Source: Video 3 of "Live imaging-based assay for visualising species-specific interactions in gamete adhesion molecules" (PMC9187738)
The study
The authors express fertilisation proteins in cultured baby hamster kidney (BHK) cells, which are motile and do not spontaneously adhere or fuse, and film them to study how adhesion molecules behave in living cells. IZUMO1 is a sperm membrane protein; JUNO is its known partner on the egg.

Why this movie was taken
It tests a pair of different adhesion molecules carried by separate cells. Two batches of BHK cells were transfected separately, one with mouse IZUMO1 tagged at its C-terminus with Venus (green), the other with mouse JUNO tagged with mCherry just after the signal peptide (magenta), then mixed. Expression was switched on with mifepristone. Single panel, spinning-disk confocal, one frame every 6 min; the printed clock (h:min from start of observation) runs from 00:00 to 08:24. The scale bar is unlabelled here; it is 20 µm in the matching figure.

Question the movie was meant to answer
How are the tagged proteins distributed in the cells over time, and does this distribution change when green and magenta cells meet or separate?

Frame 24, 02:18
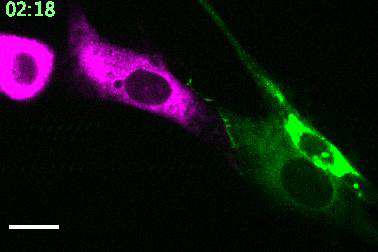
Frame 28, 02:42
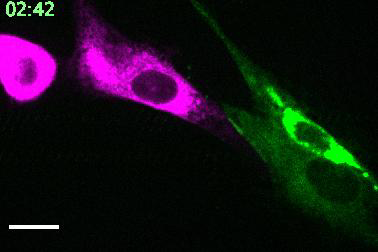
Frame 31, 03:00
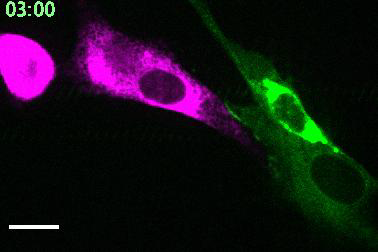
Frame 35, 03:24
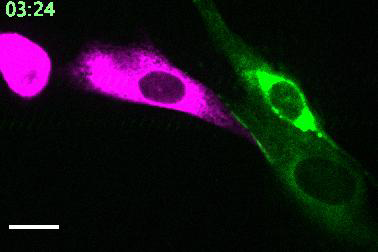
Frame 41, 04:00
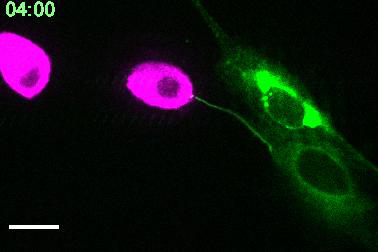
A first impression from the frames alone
Contact remnants persist as dots carrying both markers, possibly migrasome-like or torn membrane. Frames: upper clusters stay behind while the IZUMO1 corner withdraws (02:06-02:24), break into dots, and at least one small dot can be followed to 04:48, when it shifts the same way as the JUNO cell. Established: migrating cells can leave vesicles on retraction fibres (migrasomes). Inference: receptor pairing may make the two membranes tear together and leave a mixed remnant, whose survival for over two hours argues against simple dispersal after unbinding.

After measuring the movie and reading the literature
Contact breakage leaves sperm-protein dots beside partner cell
In one filmed cell pair, part of the contact between an IZUMO1 cell and a JUNO cell stretched into a thread and broke into small green dots, one of which may persist for over two hours; the movie cannot show whether the dots also carry JUNO.

Two tests this claim needs came out against it. Red signal in the dots is no more than compression gives to pure-green dots placed in the same frames, so a mixed remnant is not shown. And the followed dot does not shift with the JUNO cell overall: over 02:24-03:54 it goes up while the cell goes down. Tests that cannot be run here are a membrane dye, a migrasome marker, raw two-channel data and a binding-dead movie.

What is seen is one event in one cell pair. An IZUMO1 cell (green) and a JUNO cell (magenta) form beaded green clusters along their contact. From about 02:06 the upper corner of the IZUMO1 cell withdraws, and the clusters lag as beads on a thin thread, which at 02:18 still reaches back to that corner. By 02:24-02:36 separate dots lie beside the JUNO cell. They are far above noise.

One dot may be followed to 04:48. Its faint part scores above all 500 frame-order shuffles and above the best path with the dot removed, yet it is the strongest candidate in only 11 of 17 frames and brightens abruptly at 04:36. So survival for over two hours is probable for one dot, not proved.

The best account is a retraction fibre that breaks and leaves IZUMO1-bearing fragments. That JUNO holds them is inference. It is helped by the paper's mutants, which abolish transfer, and by Figure S3, where a JUNO cell has fine surface spikes weak in mCherry. It is weakened by the dot's motion and by Video 5, where a green dot sits by an IZUMO1 tail with no JUNO contact in view, its earlier history unknown. None of the three other movies opened repeats the whole sequence. Video 4 does show plaques with both colours at a JUNO cell, so mixed fragments remain possible for this pair.

Remnants are redder than vesicles inside the IZUMO1 cell (0.46 against 0.24). Those vesicles sit on green cytoplasm; isolated injected dots are the closer control and match the remnants.

The source paper, the nearest work, reports IZUMO1 foci on JUNO cells after detachment in 15 of 54 pairs and proposes extraction or trogocytosis. Its Figure 2C prints these dots without comment. Eph/ephrin trogocytosis and retraction-fibre vesicles are known relatives. Left as new is the thread-to-dot sequence in one pair and one probable off-cell dot.

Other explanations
1. Two membranes torn together: for, Video 4 has plaques with both colours; against, red equals that of pure-green injected dots and printed dots look green. 0.12; not excluded.
2. Migrasome: for, beads on a breaking thread; against, peak falls 147 to about 15-30 with no growth seen, the linked dot moves 28 µm whereas migrasomes are described as left behind, no marker. 0.1.
3. Late track joins different dots or drifting debris: for, 11 of 17 frames only, jump at 46-47, motion unlike the cell at 25-40; against, beats all 500 shuffles and the dot-removed path. 0.4 for the late part only.
4. Still linked to the IZUMO1 cell: true at frame 24; no ridge in coarse profiles at 30, 35, 38, limited sensitivity. 0.15.
5. Noise or compression: rejected for early green dots; sufficient for their red.

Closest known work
Nearest: PMC9187738 (source, opened): same cells and pair, discrete foci on the partner after detachment, binding-dependent. Left as new: the thread-to-dot sequence in 1 pair and 1 probable long-lived off-cell dot. PMC6781437 (opened, passages): Eph/ephrin patches and complexes transferred at repulsion; other pair, internalised. PMC11473597 (opened, passages): migrasomes on retraction fibres; cites retractosomes from broken fibres; no receptor pair between cells. PMC9671554 (opened, passages): IZUMO1 fusion; no remnants in passages read. PMC9525614: attempted, unavailable. PMC9950420, PMC5674152: abstracts only.

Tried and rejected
Red in the dots as JUNO: not supported. My own idea that nearby JUNO colour inflates the red: came out against, near and far alike. Reading the step correlation as following the JUNO cell: withdrawn, as net motion disagrees. Nearest-dot tracking jumped to the fibre and its noise column was invalid. A first off-cell count gave no output, redone in a check. Migrasome: not supported.

